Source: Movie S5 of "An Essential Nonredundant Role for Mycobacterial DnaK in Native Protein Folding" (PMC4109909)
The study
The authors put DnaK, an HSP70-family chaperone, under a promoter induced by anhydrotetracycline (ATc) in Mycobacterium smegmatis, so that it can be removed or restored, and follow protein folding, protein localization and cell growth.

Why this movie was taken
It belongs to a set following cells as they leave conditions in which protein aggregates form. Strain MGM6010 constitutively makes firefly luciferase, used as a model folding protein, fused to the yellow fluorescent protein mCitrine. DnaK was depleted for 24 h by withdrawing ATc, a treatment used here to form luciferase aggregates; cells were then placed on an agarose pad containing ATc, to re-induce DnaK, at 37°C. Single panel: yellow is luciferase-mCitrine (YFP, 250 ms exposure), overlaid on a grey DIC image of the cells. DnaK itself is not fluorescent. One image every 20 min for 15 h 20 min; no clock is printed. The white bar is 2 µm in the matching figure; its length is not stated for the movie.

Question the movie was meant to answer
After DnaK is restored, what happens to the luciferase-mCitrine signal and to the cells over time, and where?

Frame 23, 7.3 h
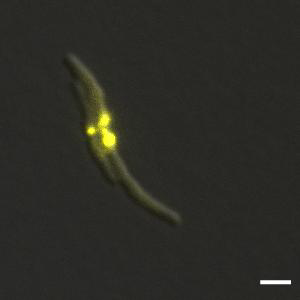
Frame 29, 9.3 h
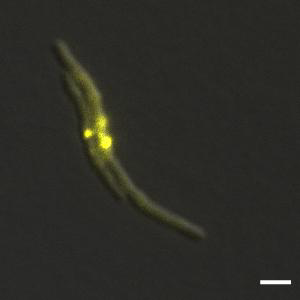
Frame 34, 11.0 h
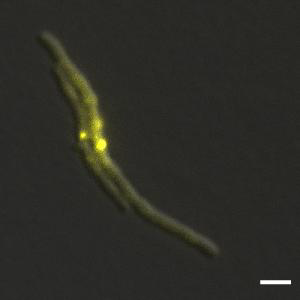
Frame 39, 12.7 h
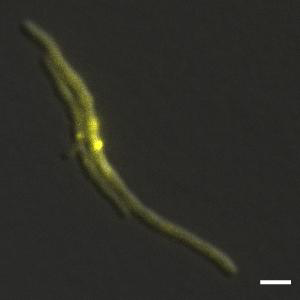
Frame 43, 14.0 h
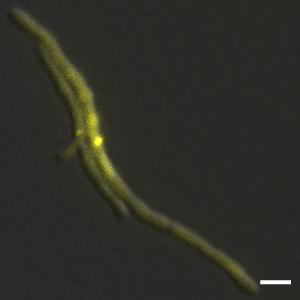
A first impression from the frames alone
The first likely division in the arm would cut off an aggregate-free daughter made entirely of wall built after the return to ATc. Seen: the kink with the dim luciferase-mCitrine gap lies about as far from the lower aggregate as the arm's tip did at roughly 7.3-7.7 h. At 14.0 h it is also about midway between that aggregate and the tip. Inference: the aggregates are fixed landmarks and wall is added at the tip, so everything beyond the kink was built in the second half of the movie. Division there would separate a fully new, focus-free cell from the old, aggregate-bearing body. Tip growth plus immobile cargo could then clear a lineage without dissolving any aggregate, and delayed division would lengthen the clean segment. Established: aggregates in mycobacteria can be inherited unequally. A daughter made only of post-stress wall is a more specific claim, and my notes did not make it.

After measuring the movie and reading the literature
One arm also lengthens beside the protein clumps
In one of two arms growing out from a clump-bearing bacterium, lengthening is at first only at the far tip but from about 7.5 to 9 hours also occurs beside the clumps, so a later division-like kink lies in wall laid early in the movie rather than halfway through it.

The needed tests, a wall pulse-label and a septum marker, cannot be run on this movie. What follows is landmark tracking in one small group of cells.

The kink is real. From 14.0 h the yellow signal dips to 0.53-0.64 of the neighbouring arm in five of five frames, 53% of the way from the lower aggregate to the tip. It looks like a division site, but that is inferred.

The reader dated the wall beyond it by assuming that wall near the aggregate never moves. I straightened the arm and followed brightness landmarks between aggregate and kink. They are static at first, then move outward: landmark C at 0.15 px per frame before frame 23.6 and 2.57 after. Landmark B speeds up more gradually, so I give the onset as about 7.5-9 h. Growth from landmark to tip barely changes (2.68, 2.87), so the arm's acceleration arises at its base.

Two checks cut in opposite directions. The upper arm, traced the same way, keeps static basal bands while its tip grows, which argues against drift or a tracing fault but means that only one of two arms shows basal extension. And the neighbouring cell's tip runs close to landmark C in frames 24-36. C is static while that tip advances earlier, and later outruns it; B, behind it, and the kink, beyond it, also move. Basal extension therefore stands, but its onset is less certain than the fit suggests. One automatic track, rejected for jumping bands, showed no switch at this time.

After correction, the kink's wall was near the tip at about 1.4-3.0 h, not 7.3-7.7 h, and roughly 1 µm beyond the starting tip. A distal daughter made only of wall added during the movie is still plausible. It is not wall from the second half, and may predate DnaK's return, which the paper's blot shows at 6 h but hardly at 1-2 h.

The likeliest cause is ordinary: a cell end beside the aggregate switches to fast growth, as mycobacterial new poles do. If a border already lies there, the kink divides a cell that is already focus-free and is not the cut that clears the aggregate. I give that border only 55%: no septum is seen and cells overlap.

The paper reports aggregate-free cells growing from the pole opposite the aggregate, and Fig 7B appears to show this same cell; Fig 2D, E show the strain before outgrowth. None I viewed addresses growth beside the aggregate. What is left as new is one arm's timing.

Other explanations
1) Reader's model (tip growth only, kink wall laid at 7.3-7.7 h). For: it fits the long arm until about 7.5 h and the upper arm throughout. Against: landmarks and the kink itself move later. About 10% for this arm. The narrower claim, wall beyond the kink postdates the movie's start, survives at about 65%: margin about 1 µm, with path errors of several px, and assuming no growth between landmarks and kink.
2) One continuous cell in which all aggregates drift back from the arm. For: the aggregate is the reference. Against: aggregate spacings stay about 19-23 px, the upper arm's base stays fixed to them, and total arm growth rises from 2.87 to 5.42 px/frame. About 10%.
3) The arm cell never held the aggregates and lies against that cell. For: cells overlap from frame 1. Not excluded; about 30%, compatible with basal growth.
4) Neighbouring-tip or tracing artefact. For: that tip runs with C in frames 24-36. Against: C is static while that tip advances in frames 12-21 and outruns it later; B, well behind it, and the kink, beyond it, also move; the upper arm control is static. About 12%.
5) Kink is a bend or focus effect. Against: 36-47% dip in 5 of 5 frames near the middle. About 20%; no septum marker.

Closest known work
Nearest: PMC6978421 (opened in part): M. smegmatis new poles switch from about 0.15 to 0.61 µm/h after a lag, measured with fixed surface marks. Same: late switch to fast growth at one end. Different: no aggregates or chaperone recovery. PMC4109909 (source, opened in part): same aggregate-free outgrowth; no landmarks. PMC3438161 (opened in part): septum at mid-cell, unequal poles. PMC6191288 and PMC5596344 (abstracts only): wall synthesis at poles; the first notes sidewall labelling by D-amino-acid probes. The mycobacterial ClpB paper on unequal inheritance of oxidised proteins is from memory and was not found. Left as new: only the timing of growth beside a persistent aggregate, in 1 arm.

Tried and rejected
First arm traces ran into the scale bar or the wrong aggregate, replaced in a check. Automatic following of a bright landmark stuck on one band and gave a break at frame 35 with 1.11 px/frame on both sides; not used, because it jumped bands, but it is a measurement against my reading. Backward tracking of the kink before frame 42 failed. The bright-zone edge was noisy, with no steady steepest point, so no rate is given. Upper-arm windows beyond about 50 px correlated poorly and are not used. Tips after frame 43 meet the bar or frame edge and are not used for rates.

